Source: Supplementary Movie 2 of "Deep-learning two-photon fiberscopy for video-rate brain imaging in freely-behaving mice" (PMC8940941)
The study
The authors image mouse motor cortex through a small spiral-scanning two-photon fiberscope. Fewer spirals per frame allow faster imaging but sample the image more sparsely. They train neural networks to process such images: DNN-1 for denoising, DNN-2 for denoising plus filling in missing pixels.

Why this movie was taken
It tests DNN-2 on one recording from a head-fixed mouse. Camk2-cre mice received AAV-flex-GCaMP6m in motor cortex; neurons express this calcium sensor (brighter when calcium rises). Colour appears to code intensity, dark blue low to yellow-white high. Top left: raw images (512 spirals/frame, about 3.3 frames/s). Bottom left: reference, the raw images after DNN-1. Top middle and right: the same raw images digitally down-sampled along the radius by 8 and 32 ("speed boost factor"). Below each: its DNN-2 output, from a network trained separately for that factor. The playback labels differ, but all panels come from the same 3.3 frames/s data. A clock in seconds is printed in the first frame. Scale bars 20 µm.

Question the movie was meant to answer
How do the DNN-2 outputs compare with the reference, in structure and in brightness over time, at each down-sampling factor?

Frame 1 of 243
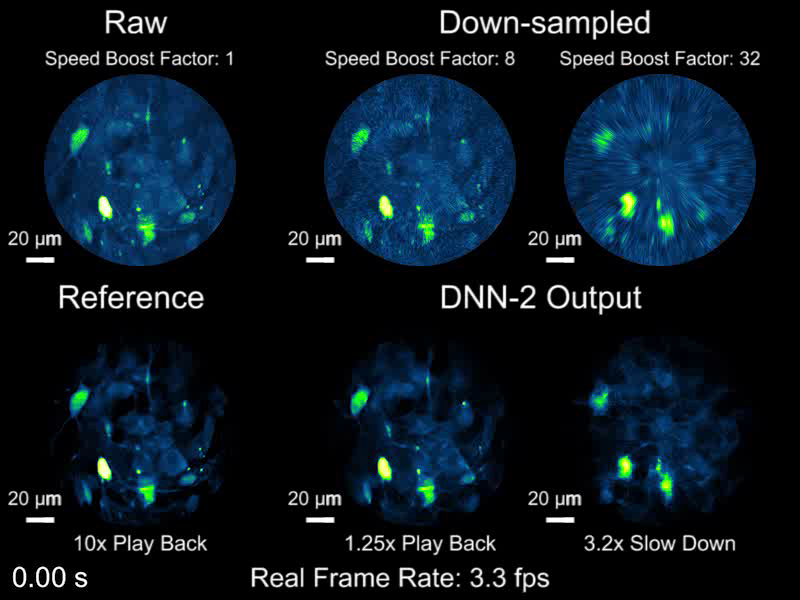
In this patch of motor cortex, Camk2-cre restricts GCaMP6m largely to excitatory neurons, probably pyramidal cells. When such a neuron fires, voltage-gated channels admit calcium, which binds the sensor and brightens it. In other work, GCaMP6m signals rise within a few hundred milliseconds and fade over about a second or more as calcium is pumped out, so 3.3 frames/s can follow transients but not single spikes. The test is whether DNN-2 can recover both the cells and these transients from fewer radial samples.

At 0 s, two somata in the reference stand out: the brightest compact cell and an elongated one with thin processes. A third bright object, an irregular patch near the lower edge, could be a soma or a knot of dendrites. Many neighbours are dim, consistent with sparse activity, but a single frame cannot separate elevated calcium from strong sensor expression or bright resting fluorescence.

At factor 8, DNN-2 keeps these three objects, a slender dendrite-like process and several puncta. At factor 32, they survive as ragged patches, while most fine processes and puncta vanish and dim cells blur together. A small punctum beside the irregular patch becomes an enlarged streak, so its shape there is not anatomy. Brightness over time remains to be tested.

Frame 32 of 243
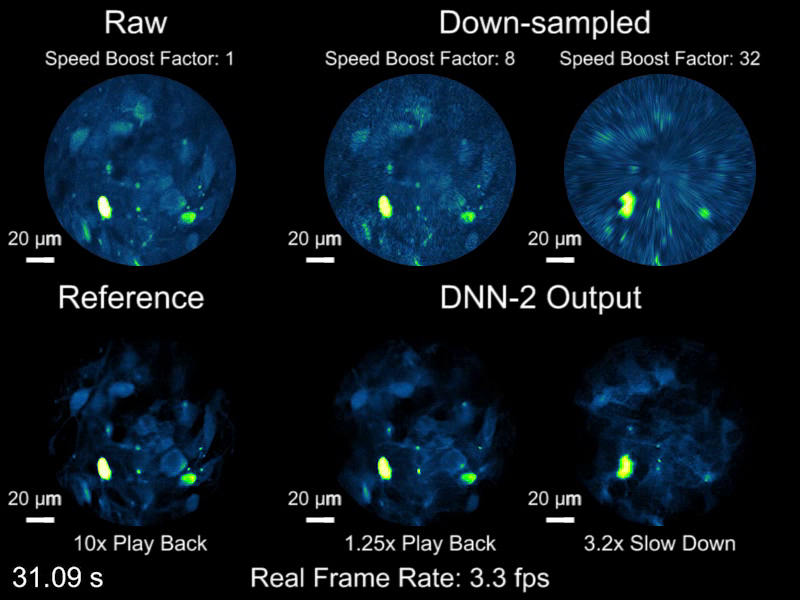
Different neurons raise and clear their calcium, so most of the brightness seen at 0 s was transient activity rather than fixed sensor level. The irregular lower patch and elongated cell fade. A spindle-shaped cell at the right rim peaks near 10 s; then an upper neuron beside the elongated one and a neuron on the right brighten together near 12 s. The upper neuron surges again near 17 s as a straight process above it lights, and a compact cell at lower right switches on near 28 s. Each large signal spans several seconds, longer than one spike's GCaMP6m decay, so bursts or repeated firing are likely. The movie shows about one image per second, so order within a second is unresolved. A branching process near the lower edge lights near 21 s, probably a dendrite. The brightest cell barely changes, suggesting sustained calcium, sensor overexpression or a saturated display.

At factor 8, DNN-2 follows these events in place and order. At factor 32 it breaks the spindle cell into pieces, reduces the lower process to puncta, and by 31 s nearly erases the compact cell, although its sparse input still shows that cell faintly. The network, not only the sampling, therefore weakens real activity.

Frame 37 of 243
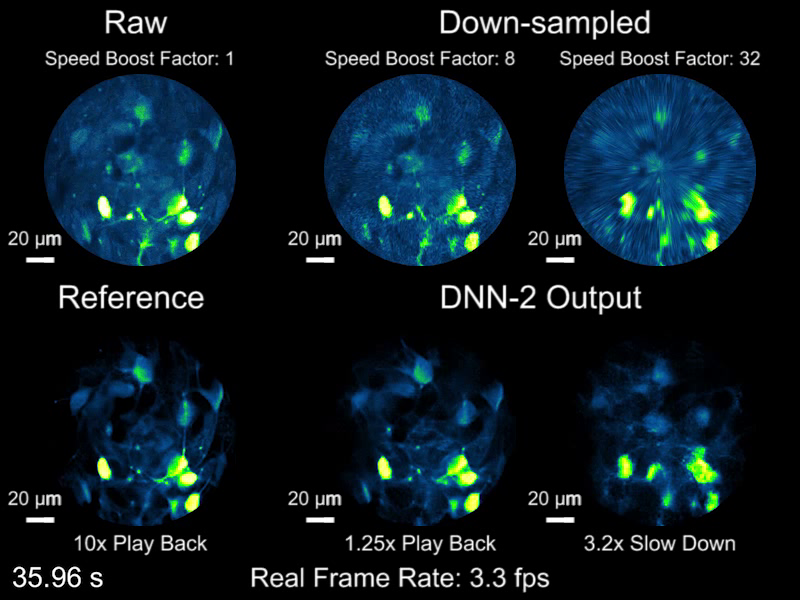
A group of neighbouring neurons now becomes active almost together, replacing the earlier smaller events. The raw images stay quiet to about 33 s while the compact lower-right cell fades; by 34 s that cell, the neuron touching it and one below surge. Over the next 2 s a top neuron, thin processes and a branching structure at the lower edge follow. Shared input or recurrent excitation, perhaps linked to movement, could drive this; behaviour is not shown. The persistently bright cell keeps its place and shape, arguing against a focus shift. Calcium in the processes may come from back-propagating spikes or local dendritic entry.

The reference and factor-8 output show this surge roughly 1 s after the raw images, while both down-sampled inputs and the factor-32 output keep step with raw. The delay is therefore probably a panel misalignment rather than slower calcium. Reference and factor 8 agree on the main somata, but factor 8 weakens the long vertical process. Factor 32 follows its input promptly yet merges the touching cells and turns branches into patches. Because its input and output are in step, the weak rendering of the compact cell at 31 s remains a real loss.

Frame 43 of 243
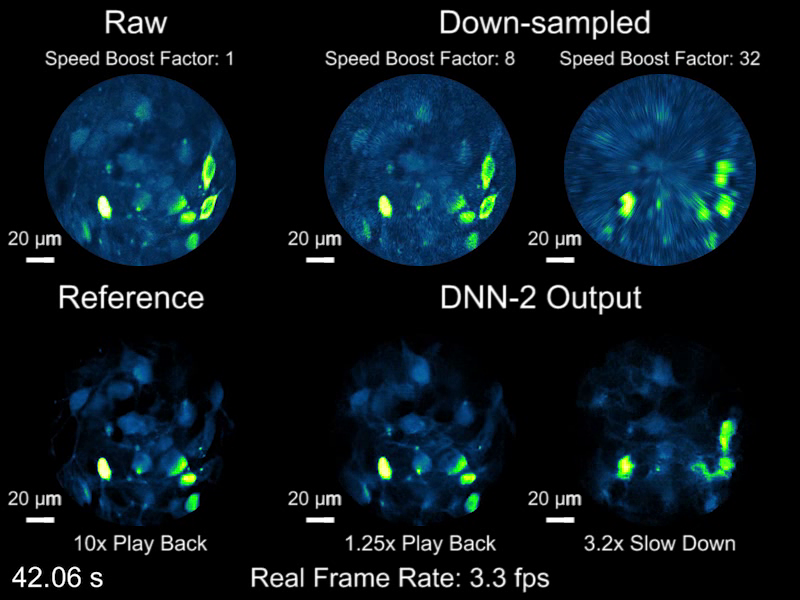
The group surge subsides as its neurons clear calcium, and then two different neurons fire. In the raw images, the thin processes and lower branching structure are mostly dim by about 38 s, whereas the three lower-right somata fade gradually through 42 s. Thin processes have more membrane per volume, so pumps probably empty them faster; continued somatic firing could also contribute.

Between 41.1 and 42.1 s, two spindle-shaped neurons at the right rim brighten together, suggesting shared input or coupling. Their dark centres fit GCaMP6m's usual exclusion from the nucleus. The persistently bright cell looks filled, consistent with overexpression, though display saturation could hide its nucleus.

The reference and factor-8 output do not yet show this pair, although the factor-8 input does, which supports a display lag shared by both. Factor 32 shows the pair immediately, but fuses them with each other and with the neighbouring active cells, so it keeps the timing but loses cell identity.

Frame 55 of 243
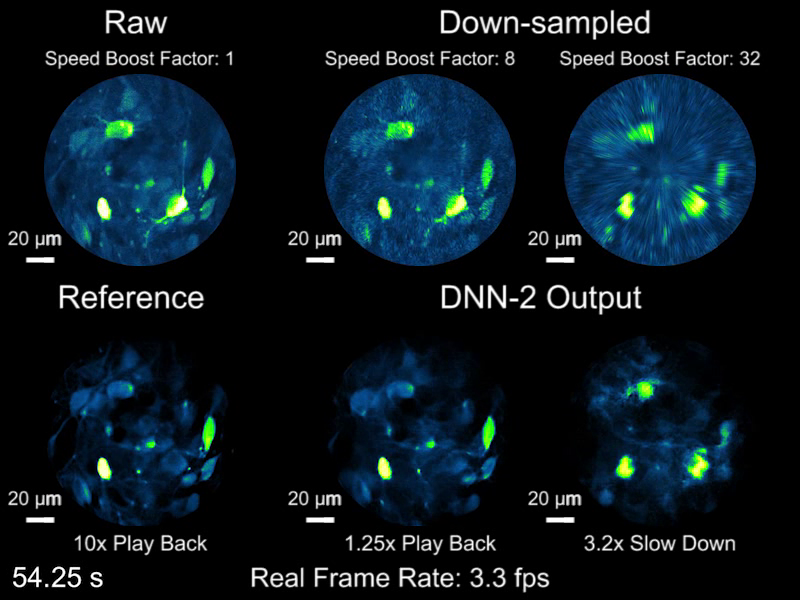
Neurons that had just been active together now fire at different times. The two rim neurons clear calcium together until about 46 s, then the upper one surges again near 47 s while its partner keeps fading; the partner rebrightens more weakly near 49 s. This weakens my idea of tight coupling and favours transient shared input or separate drive. An upper neuron brightens by 48 s, fades by 52 s and is bright again at 54 s, probably two bursts.

The strongest new event, absent at 52 s, is one of the touching lower-right neurons refiring without its neighbour. Its long vertical process and an oblique one descending toward the lower edge light with it and join the soma, so they are probably its dendrites, filled by back-propagating spikes or local calcium entry. The separate branching structure at the lower edge, active at 36 s, stays dark.

The reference and factor-8 output still lack this last event and show the upper neuron dim, as the raw images did near 53 s, so they agree with each other and lag together. Factor 32 catches both neurons promptly, but shortens the upper one to a rounded spot, loses the dendrites and under-reports the still-bright rim neuron, so both shape and relative brightness suffer.

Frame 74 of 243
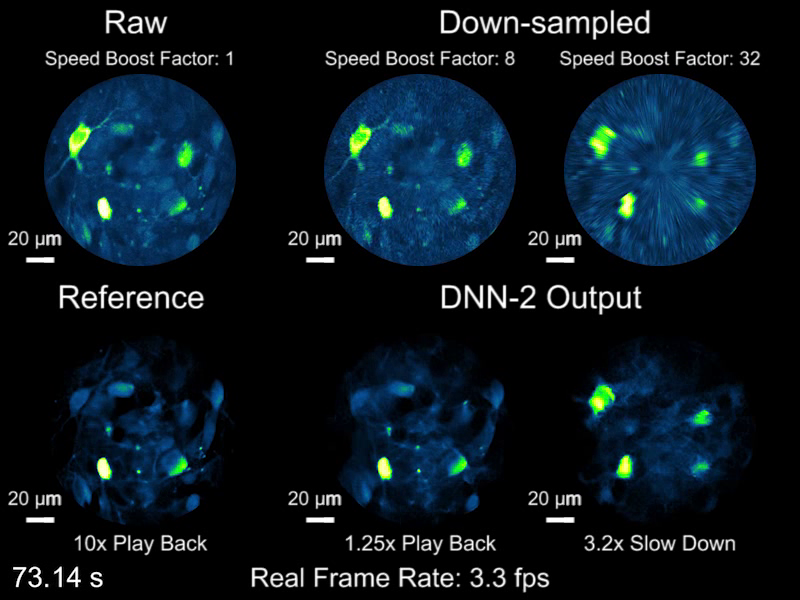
Activity passes through the patch in short episodes, ending with two quiet neurons that switch on between 70 and 73 s. At 57 s the upper neuron, one above it and the refired neuron of the touching pair are bright together, and a lower-edge neuron switches on. The upper neuron then dims over more than 10 s, too slowly for calcium clearance after one spike, so it probably keeps firing. Near 64 s a teardrop-shaped rim neuron brightens, and so does a thin straight process with no bright soma attached, probably a dendrite of a cell outside the focal plane. The touching neuron refires near 67 s with its oblique process.

By 73 s the elongated upper-left neuron shows several bright dendrites with its soma, probably carrying back-propagating spikes, and a neuron on the right is also active.

The reference and factor-8 output show the 54 s refiring by 57 s, the vertical dendrite weaker at factor 8, and the 64 s pair by 67 s. They therefore delay events rather than miss them, and should show the new pair later. Factor 32 catches that pair promptly but trims the dendrites, and earlier reduces the 64 s process to a dot and the teardrop neuron to specks.

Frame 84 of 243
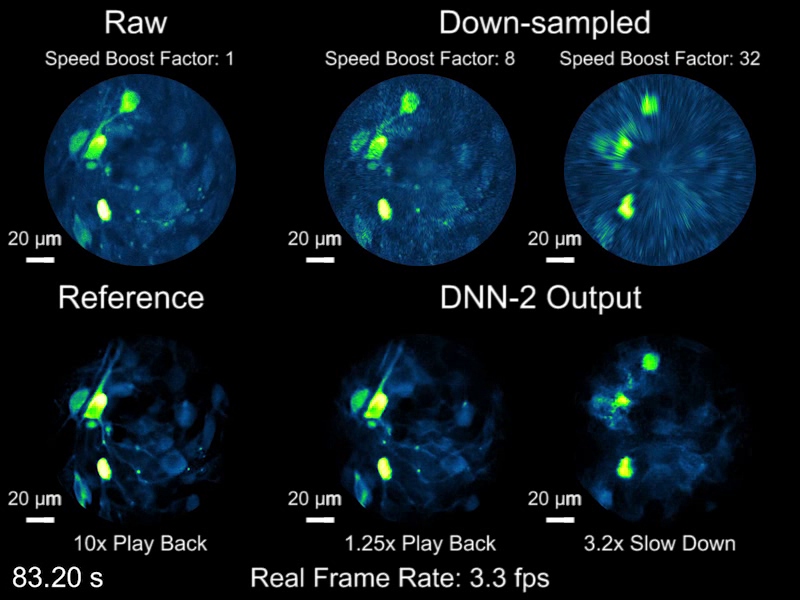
Activity passes from the upper-left neuron to its close neighbours, one after another. In the raw images, that neuron's dendrites dim by about 76 s, but its soma is still bright at 78 s, supporting faster clearance in thin processes, perhaps with continued somatic firing. A thin process near the upper edge lights by 78 s; by 80.5 s the adjacent neuron fires along with its thick process, probably a primary dendrite. Because two processes run in parallel there, the early one need not belong to that soma. A spindle-shaped cell at lower left peaks near 80–81 s, and a top neuron is bright by 83 s. The sequence could reflect local excitation or separate inputs.

The reference and factor 8 now show the 73 s pair, confirming delay, which has grown from about 1 s at the group surge to about 2.5 s. Factor 8 keeps both parallel processes but weakens the fine dendrites below. Factor 32 is prompt, but fuses the adjacent somata into ragged patches and largely loses the thick process.

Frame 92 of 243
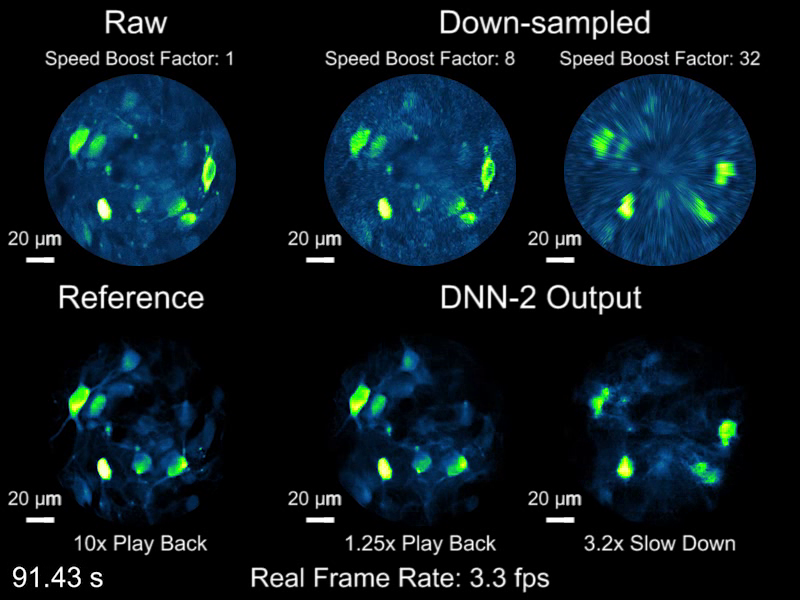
Activity returns to a neuron that fired earlier and then appears in cells across the patch. The top neuron clears its calcium after about 84 s and its thin process dims with it. By 86 s the upper-left neuron refires with its fine dendrites as its neighbour fades, and a neuron beside the persistently bright cell switches on. Because the upper-left cell now fires after its neighbour, the earlier order was probably not a fixed one-way relay.

A lower-right neuron fires by 90.5 s. Within another second the touching cell below it and a rim spindle brighten, the spindle with a dark, probably nuclear, centre. Shared input could explain this near-coincidence.

The reference and factor 8 agree on the main somata but lack the last pair, repeating their delay; factor 8 weakens the upper-left dendrites. Factor 32 shows the new activity promptly, but rounds the spindle, fuses the touching cells and nearly loses two somata still moderately bright in the raw images.

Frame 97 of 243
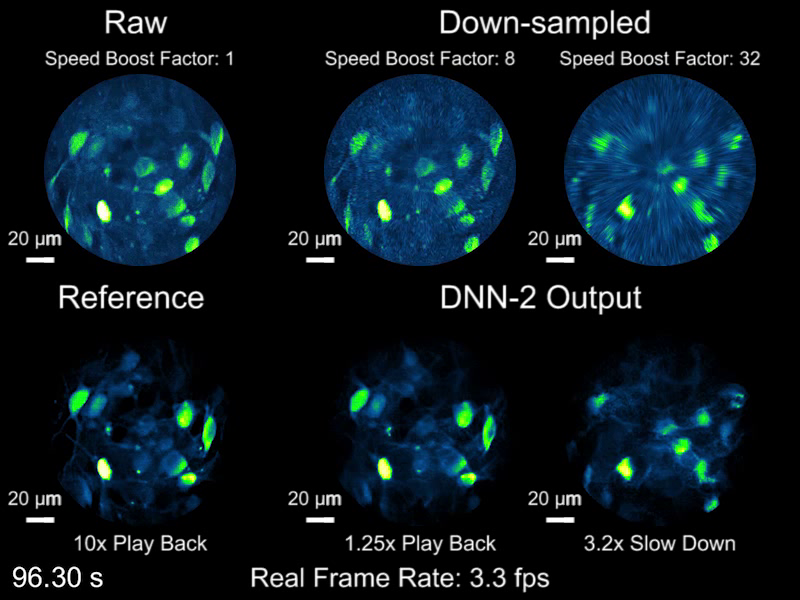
Activity now spreads through more of the patch, with neurons recruited in steps rather than all at once. In the raw images, a neuron just inside the rim spindle fires by 93 s, an upper-rim neuron and one at the lower edge by 94.5 s, and one near the centre by 95.4 s, with a process that is probably its dendrite. Its inner neighbour and thin left-rim processes follow by 96.3 s. Shared input reaching cells with different thresholds could stagger them like this; local excitation is also possible. Meanwhile the rim spindle and upper-left neuron dim as they clear calcium.

The reference and factor 8 show the spindle about 3 s late and the 93 s neuron only now, so their shared lag is still growing. They agree on these somata, but factor 8 weakens the left dendrites. Factor 32 is prompt, yet it reduces the upper-rim neuron to specks and nearly loses the fading spindle and left-rim processes.

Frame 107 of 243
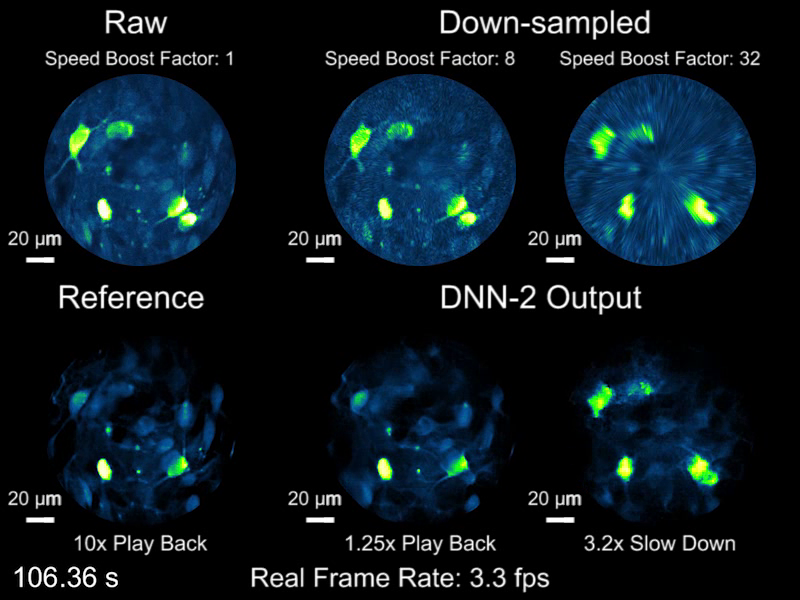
The broad recruitment ends as neurons clear their calcium over about 5 s, leaving the patch quiet near 101 s before a smaller set fires. In the raw images, most somata fade together, so shared input probably ended, although behaviour is not shown. One of the touching lower-right neurons then fires by 103.3 s with its vertical and oblique processes, again marking these as probable dendrites. By 104.5 s its neighbour begins to brighten and an arch-shaped upper neuron switches on. By 106.4 s the upper-left neuron refires with its dendrites while the vertical process dims ahead of its soma. This staggering could reflect separate inputs or local excitation.

The reference and factor 8 show the earlier recruitment by 98.4 s and its decay, then the 103 s firing by 106.4 s; the later cells have not yet appeared, fitting the shared 2–3 s lag. Factor 8 weakens the vertical dendrite. Factor 32 is prompt but under-reports fading somata, fuses the touching pair, trims dendrites and breaks up the arch.

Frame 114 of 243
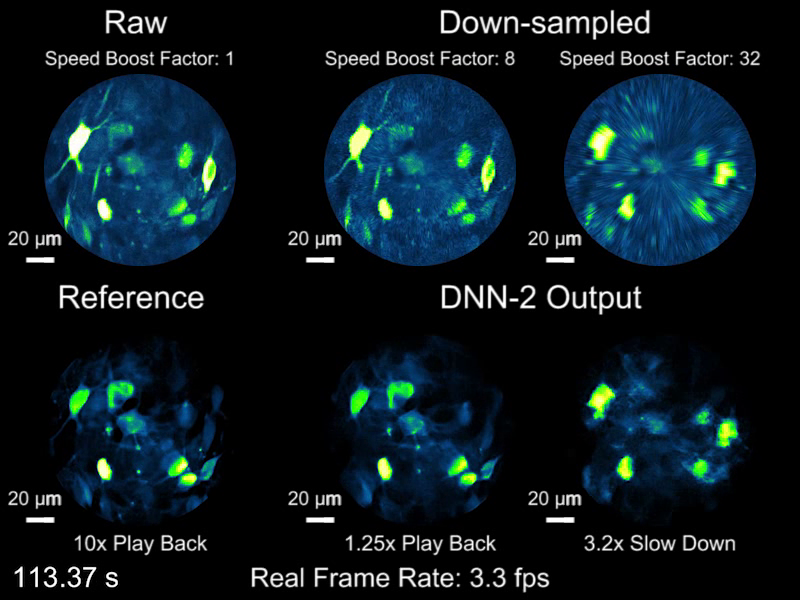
Neurons across the patch fire in a new sequence, ending with a stronger second burst in the upper-left neuron and then activity at the right rim. In the raw images, an angular neuron beside the touching pair switches on by 107.6 s and then slowly fades. By 110.6 s the upper-left soma has dimmed, its dendrites more completely, while a central neuron brightens faintly. At 111.5 s the upper-left soma and dendrites relight together, and the soma keeps brightening to 113.4 s, suggesting continued spiking that back-propagates. A rim spindle with a dark, probably nuclear, centre appears by 112.5 s, and an inner neighbour is bright by 113.4 s; shared input is possible.

The reference and factor 8 show the angular cell by 110.6 s and the central cell by 112.5 s, but not yet the second burst or rim pair, fitting their lag. They agree on the hook-shaped upper neuron. Factor 32 shows the rim pair promptly, but makes the spindle a patch, under-reports its neighbour, loses the angular cell early and reduces upper dendrites to specks.

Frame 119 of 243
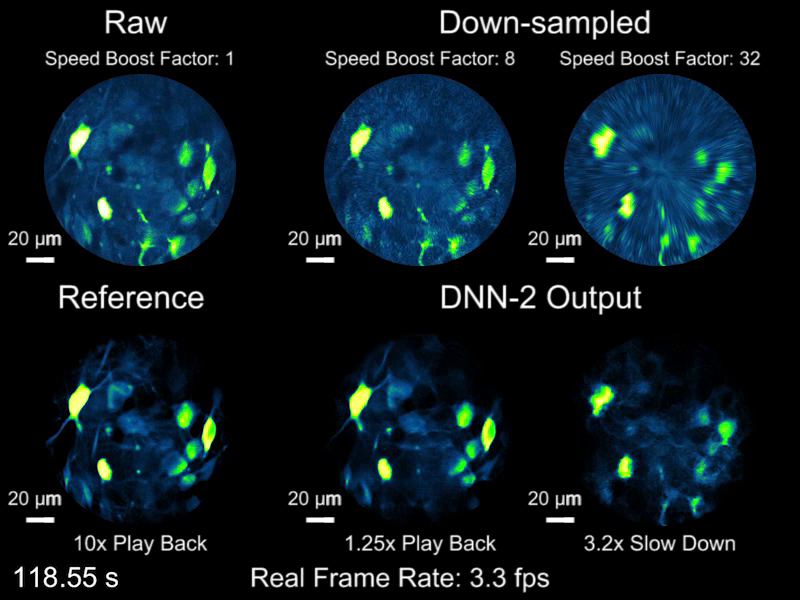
Calcium activity moves from the right rim to the lower edge, and upper-left dendrites clear ahead of their soma. In the raw images, a neuron between the rim spindle and the touching pair brightens by 114.6 s, then this group fades gradually. At 117.6 s a thin branching process lights near the lower edge; by 118.6 s it is brighter and a neighbouring lower neuron has switched on. The touching pair is fading then, with its own oblique process dark, so these branches probably belong to a different cell. They may be its dendrites, with local calcium entry or back-propagating spikes.

The reference and factor 8 show the second upper-left burst by 114.6 s, the spindle by 116.4 s and its inner neighbours by 117.6 s. They agree closely, but their shared lag is now 3–4 s; its steady growth since 34 s suggests drifting panel timing, not calcium kinetics. Factor 32 shows the lower event promptly, but only as fragments, and under-reports the spindle's inner neighbour.

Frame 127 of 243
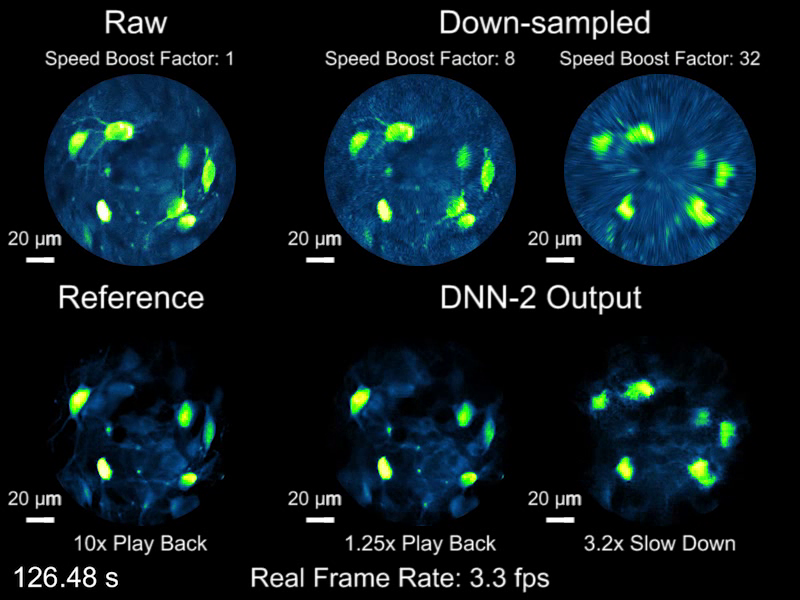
Three neurons in separate parts of the patch become active almost together after several seconds of mostly solitary firing. In the raw images, the neuron just inside the rim spindle refires near 119.5 s, and the lower branching process clears by 121.6 s as the compact lower-right cell switches on; that cell stays bright, renewed near 124 s, while the upper-left soma dims slowly. Between 125.6 and 126.5 s the arch-shaped upper neuron lights with long fine dendrites, the neuron touching the compact cell fires with its vertical and oblique processes, and the rim spindle rebrightens. Their separation fits shared input better than a local relay, though chance coincidence is possible. The lower branches stay dark as that touching neuron fires, so they again behave as another cell's.

The reference and factor 8 show the lower process at 121.6 s, 3–4 s late, and the compact cell by 123.4 s; they agree closely but lack the new trio. Factor 32 shows it promptly, but loses the dendrites, fuses the touching cells, and earlier under-reports the spindle and upper-left soma.

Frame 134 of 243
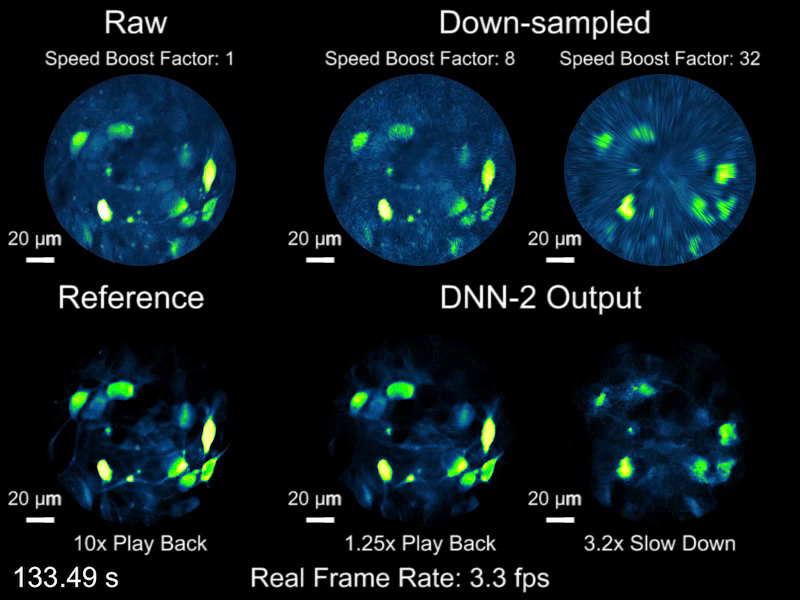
The rim spindle fires hardest in this interval as the rest of the trio clears calcium, and activity then passes to fresh cells. In the raw images, the spindle surges to its peak at 127.7–128.6 s and remains bright to 133.5 s, suggesting a strong burst followed by slow clearance or continued spiking. The arch neuron's dendrites and the vertical process have dimmed by 130.7 s, while their somata fade more gradually. A neuron outside the touching pair and a small spot near the persistently bright cell are on by then; the spot may be a process crossing the focal plane. A lower-edge neuron switches on at 133.5 s. The trio therefore shared an onset but not a time course, so if common input drove it, that input acted on differing intrinsic responses.

The reference and factor 8 show the trio by 130.7 s, the spindle surge by 131.7 s and the outer neuron by 133.5 s, about 4 s late. They match closely, though factor 8 weakens the arch's dendrites. Factor 32 is prompt, but makes the spindle a block, underplays the fading somata and shows the lower-edge cell only faintly at its onset, although its input shows it clearly.

